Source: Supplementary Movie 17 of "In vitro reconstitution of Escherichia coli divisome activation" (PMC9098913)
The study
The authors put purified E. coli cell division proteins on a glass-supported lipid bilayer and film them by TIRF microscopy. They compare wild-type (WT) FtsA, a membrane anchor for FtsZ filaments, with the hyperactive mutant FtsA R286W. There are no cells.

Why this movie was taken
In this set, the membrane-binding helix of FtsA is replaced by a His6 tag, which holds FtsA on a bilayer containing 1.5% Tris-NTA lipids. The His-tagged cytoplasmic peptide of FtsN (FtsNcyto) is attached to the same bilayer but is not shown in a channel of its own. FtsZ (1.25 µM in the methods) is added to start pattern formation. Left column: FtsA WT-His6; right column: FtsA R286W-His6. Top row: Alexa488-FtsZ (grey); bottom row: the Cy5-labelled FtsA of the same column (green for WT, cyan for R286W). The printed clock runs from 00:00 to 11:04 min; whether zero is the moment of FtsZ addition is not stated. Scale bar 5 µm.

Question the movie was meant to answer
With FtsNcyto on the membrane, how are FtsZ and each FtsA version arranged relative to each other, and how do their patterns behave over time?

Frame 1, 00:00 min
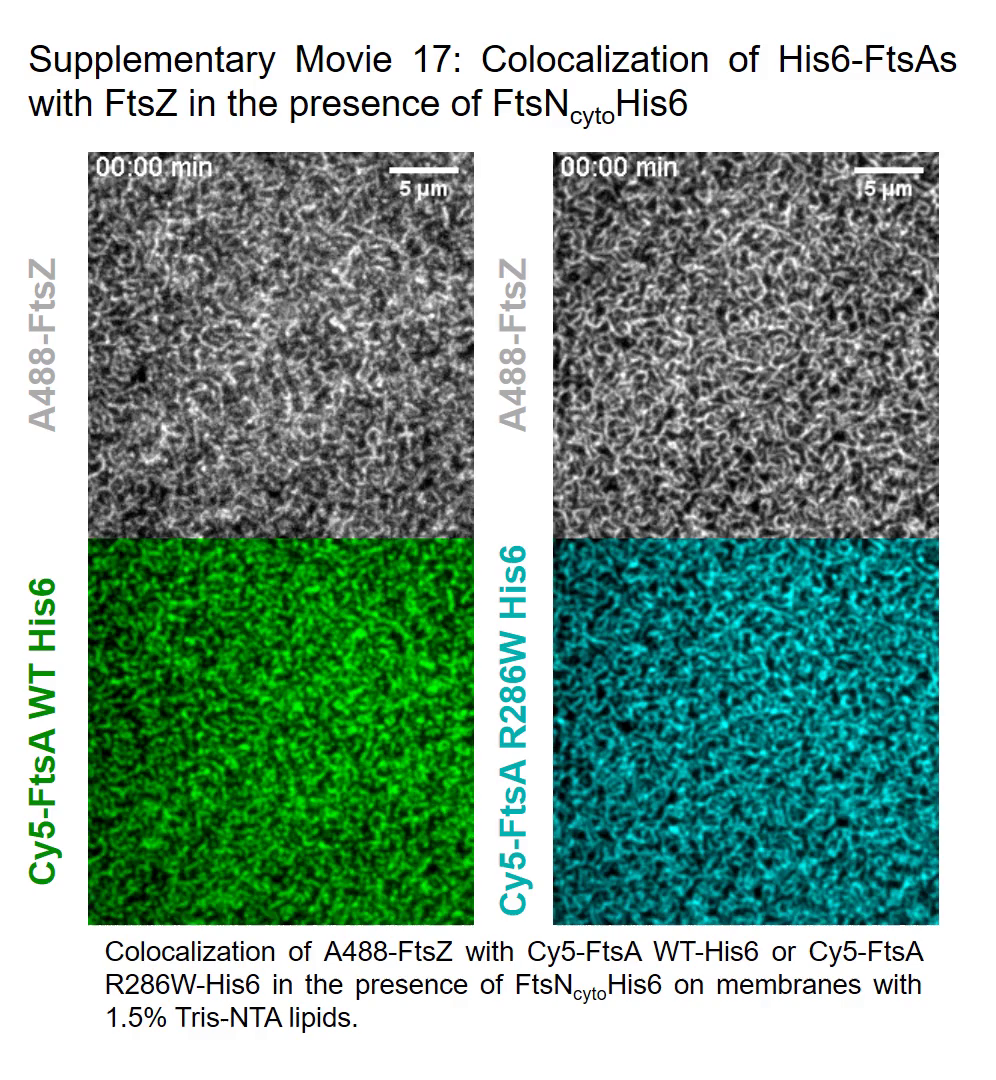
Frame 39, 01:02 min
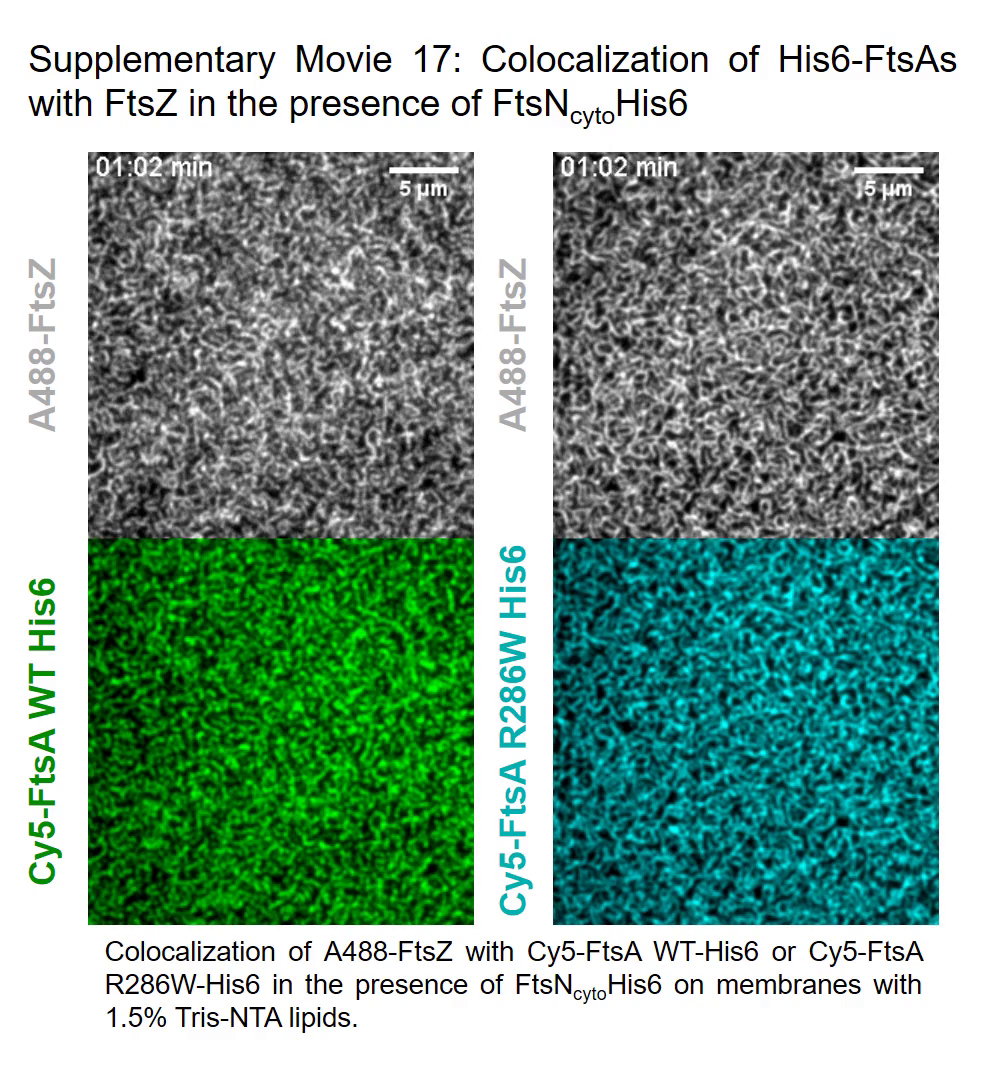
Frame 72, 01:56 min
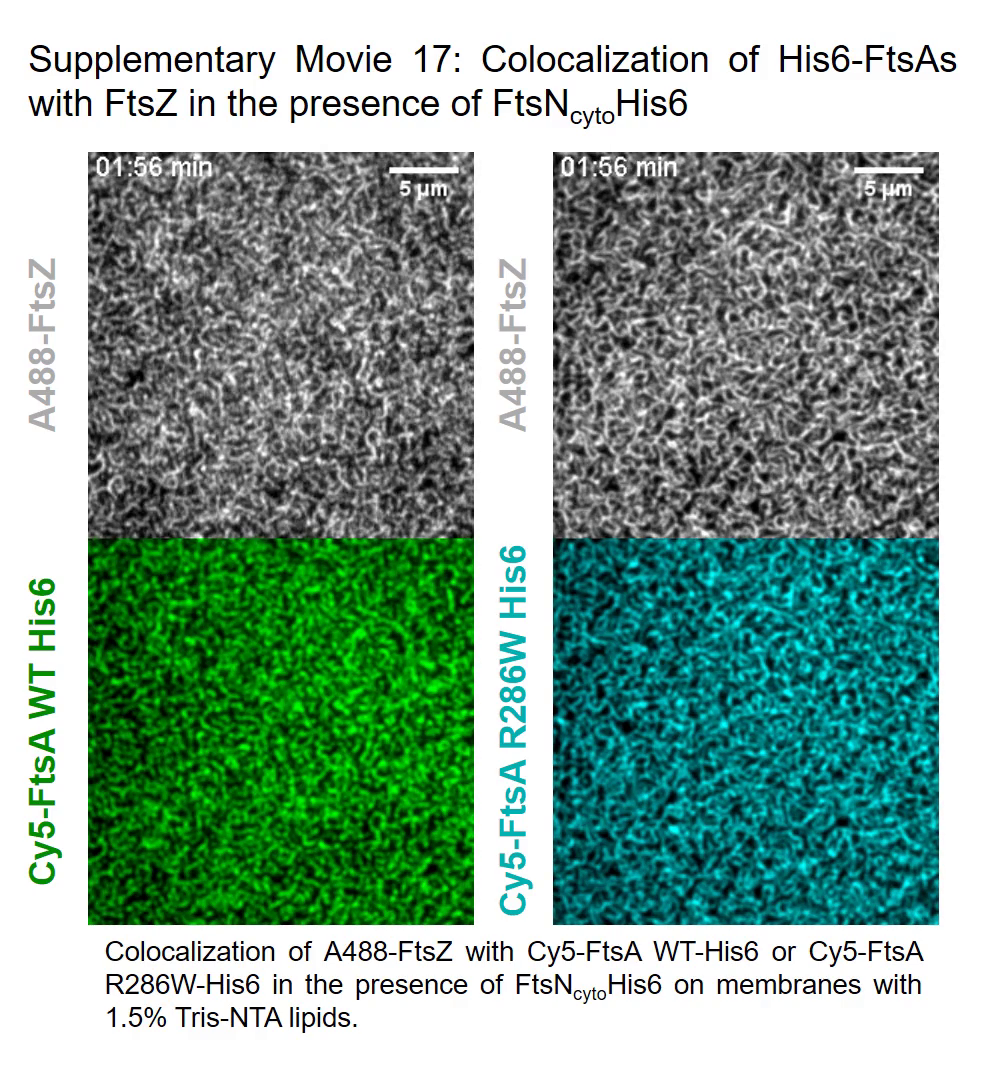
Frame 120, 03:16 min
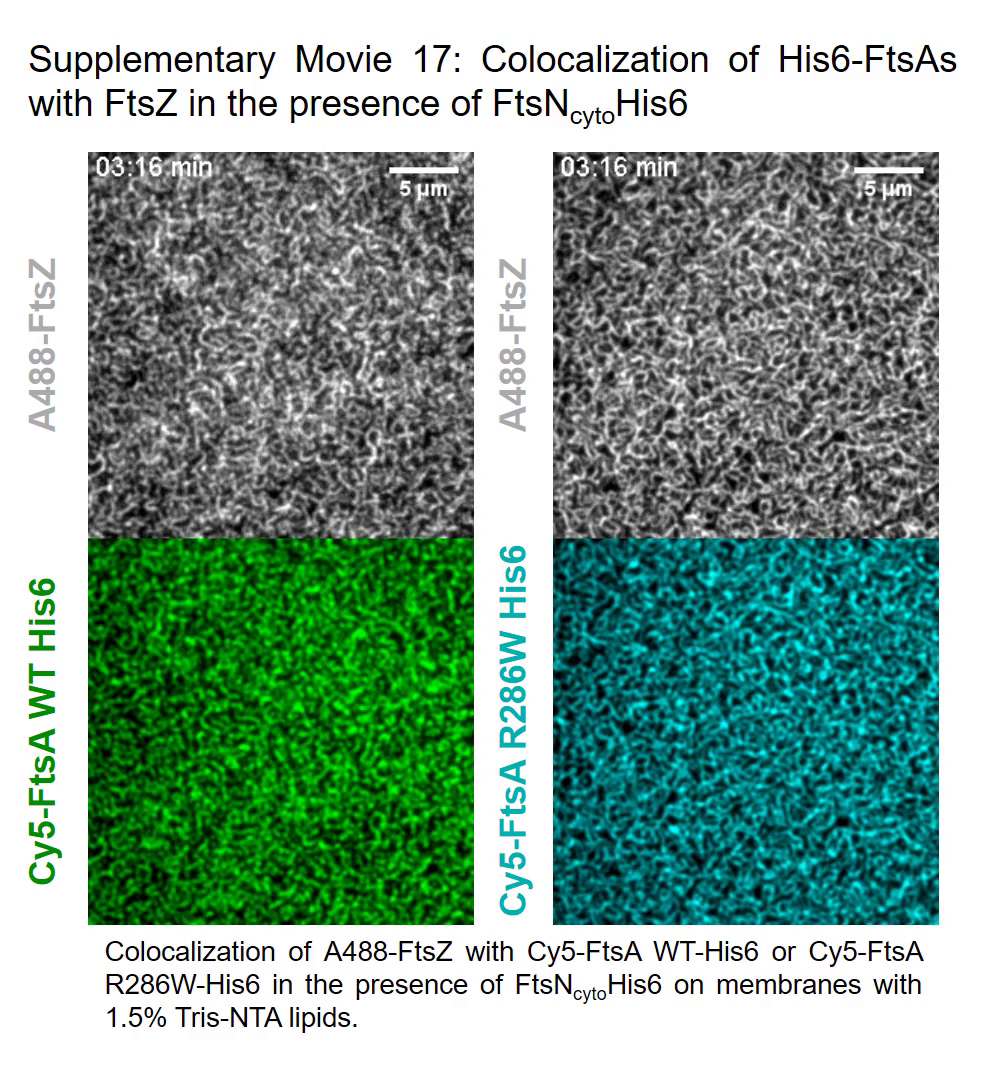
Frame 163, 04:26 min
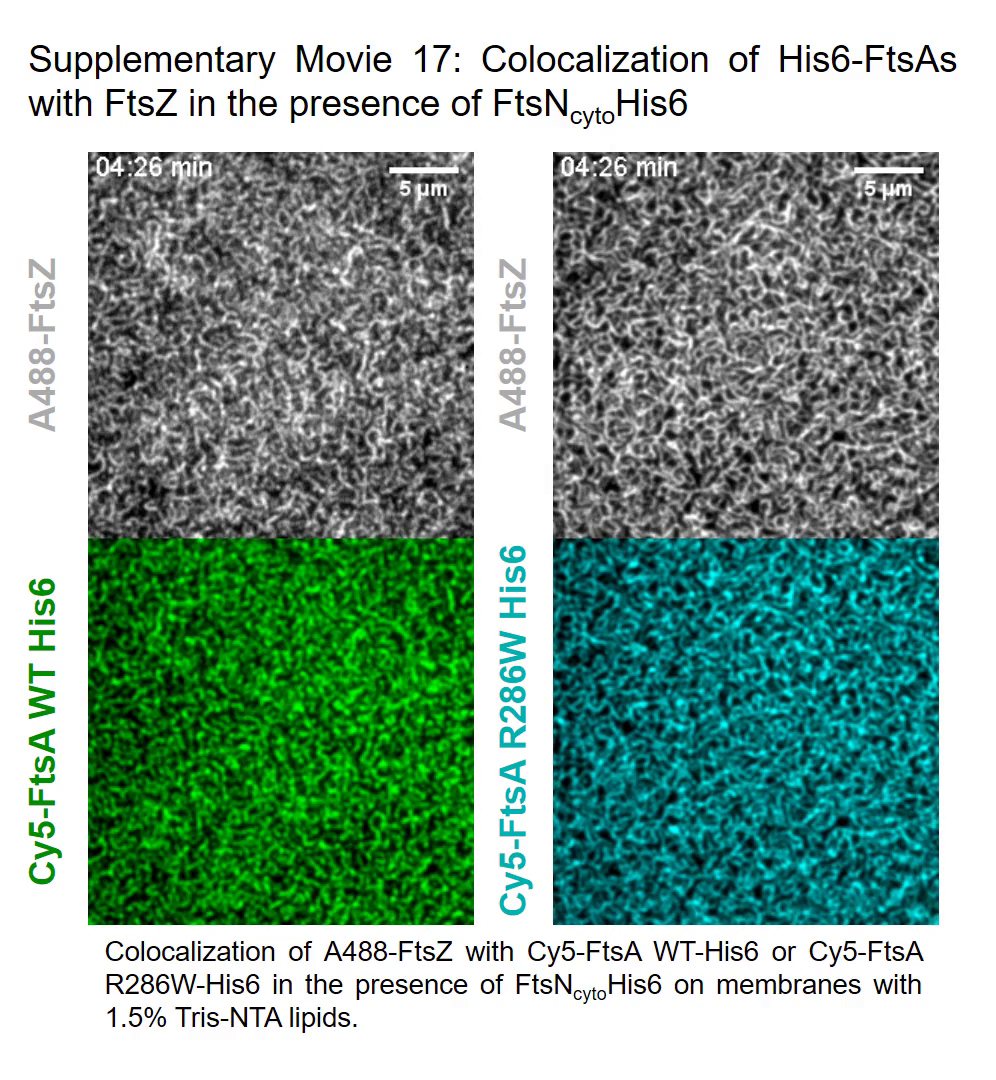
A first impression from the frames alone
The FtsA-FtsZ mesh keeps its layout for eleven minutes, with no traceable filament end, on WT as on R286W. Seen: the gap, hook and stemmed loop on WT stay put, and self-correlations recorded in the notes remain about 0.87-0.88 after ten minutes (20 s averages, drift-corrected). Known: FtsZ treadmills at about 50 nm/s in earlier reconstitutions and subunits stay only seconds. Inference: either FtsZ turns over along a fixed FtsA track, or FtsNcyto with the His-tagged anchor slows turnover. These are different physical states, and a static image cannot separate them. A lasting track with a mobile polymer on it would be a notable form of organisation.

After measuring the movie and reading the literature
Division-protein mesh stays frozen, as authors report
In both fields filmed with tag-tethered FtsA and the FtsN peptide, the FtsZ-FtsA mesh keeps nearly the same layout for eleven minutes; the authors describe this themselves and state that FtsZ subunits still exchange in about 9.5 seconds.

FtsZ filaments on FtsA normally keep rearranging. Here FtsA is held by a His6 tag and the FtsN peptide shares the membrane. The first reader saw that the mesh keeps its layout and asked whether FtsZ is frozen or flows along a fixed track. That choice cannot be settled from this movie: it needs bleaching or single molecules.

The persistence is right, in 2 of 2 fields. With repeated video frames removed, FtsZ correlates with its start at 0.87 after ten minutes on both WT and R286W, and FtsA at 0.94 and 0.92. Drift is under a pixel. The columns share no camera pattern, while FtsZ matches its own FtsA at 0.75-0.81. Kymographs are straight stripes.

Without FtsNcyto the layout lasts less long. At two minutes Movie 17 stands at 0.90 and 0.93, above all 14 FtsN-free panels (0.01-0.83). The same-density comparison is less dramatic: WT 0.52, in a panel that loses focus and then freezes, and R286W 0.83, falling to 0.68 at four minutes. Tethering alone thus slows the R286W pattern already. Movie 18, with FtsNcyto, also keeps its FtsA mesh.

'No traceable end' is only weakly supported. A difference-image test finds outward-moving peaks in native R286W and in R286W-His6 at 0.8-1.0% and none here, but it misses added faint comets and finds no clear peak in three FtsN-free His6 panels.

The source already answers most of the question. Its movie legend says dynamics are dramatically decreased; the text calls FtsA practically immobile; the Peer Review File calls the pattern 'very static', attributes it to lost anchor exchange, and states that FtsZ still turned over with a recovery time near 9.5 s. The same fields appear there with bleaching and diffusion data. This favours exchanging FtsZ on a fixed FtsA layer over arrested FtsZ, on the authors' word rather than on my measurement. That the fixed FtsA holds the filaments in place is inference, and the authors admit that surface densities were not controlled.

Related results exist: ZapA gives a persistent FtsZ network with unchanged treadmilling, permanently tethered FtsZ gives an immobile mesh, and FtsNcyto slows FtsZ reorganisation on native FtsA (Fig. 2h).

The finding is real, but it is the point the authors made with this movie. What stays open is whether FtsZ exchange along the fixed layer is directional.

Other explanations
1. FtsZ turnover itself arrested (the reader's second option), about 8%. For: no visible end motion, by a weak test. Against: the authors' stated 9.5 s recovery.
2. Depleted GTP or non-cycling FtsZ, under 5%. For: nothing in the movie excludes it. Against: the same statement; related assays contain 4 mM GTP.
3. Camera pattern, bleed-through, repeated frames or averaging, under 3% as the main cause. Against: cross-column correlation near zero, repeats removed, persistence in single frames. Smoothing could hide small fast motion but not create an 11 min layout.
4. His6 anchoring or density, without need for FtsNcyto: about 5% as the main cause, about 30% as a real contributor. For: R286W-His6 at 1.5% without FtsNcyto is already fairly persistent, 0.68 at 240 s. Against: WT-His6 at 1.5% falls to 0.52 by 120 s over a homogeneous FtsA layer, though with the focus change noted.

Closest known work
Nearest: PMC9098913 (source, opened): same movie, observation and explanation. Left as new: only a correlation value out to 11 min.
PMC6917738 (opened, passages): ZapA slows pattern autocorrelation decay about 4-fold with unchanged treadmilling (about 50 nm/s) and FRAP (about 7 s). Same principle; differs in crosslinker and reversible FtsA.
PMC7320174 (opened, passages): FtsZ-YFP-mts-His6 gives static rings and an immobile mesh, blamed on a static membrane component; cites ZipA-FtsZ as a static mesh. No FtsA or FtsN.
PMC6016244 (opened, passages): high-density ZipA on NTA lipids gives apparently static FtsZ filaments; different anchor.
PMC7613929 (opened, passages): FtsN tail makes FtsA form antiparallel double filaments; no FtsZ layout dynamics in what I read.

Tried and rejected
The WT 1.5% control value of 0.35 at 234 s is withdrawn: that panel freezes after about frame 66 and goes out of focus near frame 50, so only lags to 120 s are used. Reading the roughly 10 s FtsZ decorrelation as turnover: rejected, smoothing or noise could produce it. Motion test as proof of no treadmilling: rejected after the spike-in and the negative controls. Fixed camera pattern: rejected. Automatic scale-bar reading failed; pixel sizes were taken by eye and control times from printed clocks of some panels (applied to all panels), so control times and speeds are approximate. Some control panels (0.6%, 2.0%) have a poor mesh, which lowers their correlation. A full-colour stack ran out of memory.

